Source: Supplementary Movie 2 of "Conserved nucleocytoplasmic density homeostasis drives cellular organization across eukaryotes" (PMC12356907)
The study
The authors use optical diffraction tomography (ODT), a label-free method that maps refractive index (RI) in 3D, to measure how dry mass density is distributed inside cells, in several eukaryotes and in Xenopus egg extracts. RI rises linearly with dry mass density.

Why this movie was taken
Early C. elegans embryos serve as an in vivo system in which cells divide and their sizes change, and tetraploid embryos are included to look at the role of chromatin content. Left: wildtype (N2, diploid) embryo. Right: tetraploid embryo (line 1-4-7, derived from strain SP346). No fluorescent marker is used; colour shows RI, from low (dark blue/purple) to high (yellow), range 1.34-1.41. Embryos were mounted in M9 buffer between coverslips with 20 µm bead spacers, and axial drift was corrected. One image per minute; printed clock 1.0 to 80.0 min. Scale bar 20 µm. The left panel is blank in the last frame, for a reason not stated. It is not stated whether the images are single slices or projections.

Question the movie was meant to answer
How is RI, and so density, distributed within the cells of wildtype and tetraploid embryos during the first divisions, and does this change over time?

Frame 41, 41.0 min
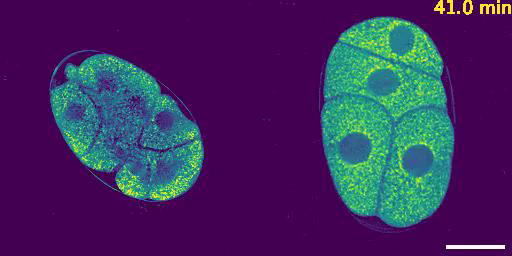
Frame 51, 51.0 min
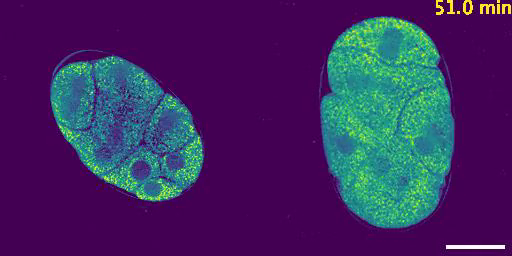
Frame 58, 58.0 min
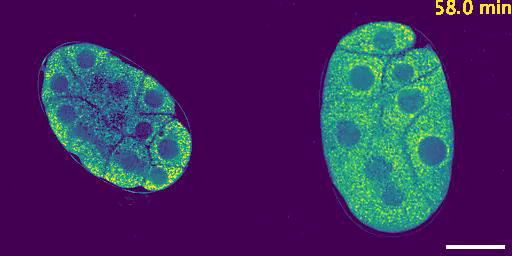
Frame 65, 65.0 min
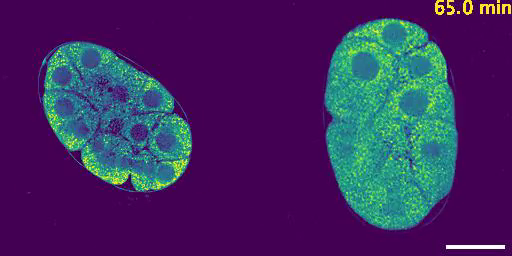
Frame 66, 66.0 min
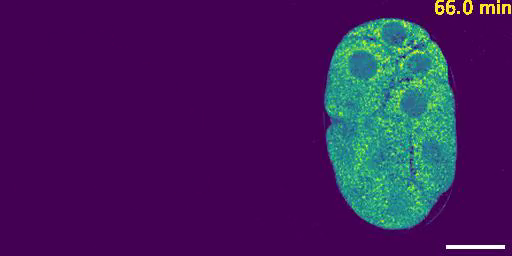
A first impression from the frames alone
Beaded low-density pockets open along cell contacts around mitosis, then vanish or merge into seams. A row of low-density spots lies along the AB-daughter contact at 39-46 min, just before both cells divide, and the seam is hard to see by 48 min. Similar beads line interior contacts at 64-68 min while AB descendants divide, then give way to thin continuous seams by 73-76 min. Possible explanations are fluid trapped as microlumens when contacts loosen during mitosis, followed by coarsening or drainage as in hydraulically opened junctions elsewhere, or early steps toward the blastocoel. The link to mitosis is seen only twice and focus changes are a strong rival.

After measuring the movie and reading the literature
Early beads flicker; late gaps remain unresolved
In one tetraploid worm embryo, dark beads along an early cell contact flicker within a minute and look like specks seen inside cytoplasm, so they are probably imaging speckle, while longer-lasting beads at the later stage could be speckle or ordinary gaps between cells.

What cannot be tested comes first. The claim of mitotically opened fluid pockets needs depth stacks, a membrane label, a fluid tracer and several embryos. There is one tetraploid embryo, one displayed plane and no usable second movie. Cause is inferred throughout.

The beads themselves are visible. Along the contact of the presumed AB daughters, however, they flicker: beaded at 39, smooth at 40 and 42, beaded at 43 with a tail, heavily beaded at 46, smooth at 47. Of 19 clusters in frames 39, 43 and 46, only one persists in both neighbouring frames. None of 17 clusters inside cytoplasm in frames 1-30 does so either. Those cytoplasmic specks reach the same darkness and cannot be gaps between cells; the patch at 30 min has 94 dark pixels, with none a minute before or after. Beads at 39 and 46 also spill beside the contact. For these early beads, intermittent reconstruction speckle on a normal contact is the best reading, about 85%.

Several results weaken a blanket artefact verdict. Most clusters in frames 1-30 are on contacts or furrows (48 of 65), and the AB/P1 contact has them in every frame from 16 to 26. That long presence also includes interphase and so speaks against mitotic opening. The remote dip in density is small in the frames of interest, depended on masking, and the stripe test was null.

The later beads differ. At 65-68 min, 13 of 30 clusters persist on both sides, and they last about six frames before vanishing by 70. Stills in Fig. 6a show dark spots at contacts in 8-cell tetraploid and 16-cell embryos of both kinds. I now put real narrow spaces at about 40% and speckle at 50%. I saw no sequence of merging, and thin seams at 73-76 min are ordinary contacts. The seam fading at 48-51 min fits changing cell shapes through one plane, also inferred.

The source paper reports densities and volumes, not pockets. Microlumens at contacts are known in 28-cell C. elegans, so real late gaps would be an earlier case of a known kind.

Conclusion: beads partly confirmed; the mitotic hydraulic story is not supported. The novelty label "artefact" applies to the 39-46 min beads; the 64-69 min beads are undecided.

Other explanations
1. Mitosis-opened fluid pockets at 39-46 min: about 5%. For: strongest burst at 46, just before nuclear breakdown. Against: beads at 39 with round interphase nuclei; smooth contact at 40 and 42; clusters at the AB/P1 contact in all 11 frames 16-26, including interphase. Only two division rounds in one embryo, so mitotic timing was not tested statistically.

2. Real intercellular spaces or early blastocoel at 64-69 min: about 40%. For: 13 of 30 clusters persistent, they mostly follow contacts, similar dark spots at contacts in Fig. 6a, and microlumens known in 28-cell C. elegans. Against: gone from the measured box by 70 min; pixel overlap only 11-66% per frame; no fusion seen. Mitotic control is a further unproven step.

3. Focus or section change: about 10% for beads at either time. Nuclei and outlines change little between 38-40 and 45-47; no z-stack, so not excluded. It is the likely cause (about 70%, inferred) of the seam fading at 48-51, when the cells divide.

4. Organelles or yolk: below 3%; they would not appear and vanish in single frames.

5. Compression: below 5% as main cause, though it may make specks blocky.

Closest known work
PMC8445475 (opened passages): nearest. Theory of cavity formation by microlumen coarsening; its Fig. 1B legend names an electron micrograph of a 28-cell C. elegans embryo, citing Nance and Priess 2002 (not opened). Same: fluid spaces at contacts in this species. Differs: later stage, fixed, no ODT, no mitotic timing. Left as new, if real: brief opening around the 8-to-16-cell stage in a live tetraploid, not established here.

PMC10656516 (opened passages): hydraulic microlumens in adhered vesicles that fuse, collapse or heal. Same: proposed mechanism. Differs: no embryo data, no mitosis.

PMC10140380 (opened passages): multiple scattering and aberration degrade RI tomography of thick samples, and the Rytov model failed in theirs. Same: general class of artefact. Differs: does not show this flicker.

PMC6804780 (abstract only): ODT for multiply scattering samples.

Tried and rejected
Stripe-direction statistic: null. Off-contact counts within 18 px of the seam: include nuclei, not used. Remote-cytoplasm test with a 4 px exclusion: not significant (rho -0.19); with nuclei and 15 px excluded it is, so this support depends on the mask. Diploid absolute threshold: uninformative. Control box of a check fell on a nucleus: discarded. Seam-distance counts at 15-23: 57 of 62 of the darkest frame-19 pixels were on the real AB/P1 seam, so frame 19 is used only through its cytoplasm box. Automatic on/off-contact score of a check is biased towards seams, since its cut-off is also met by texture; I used the marked pictures and positions. Tetraploid frame 75 is blank.

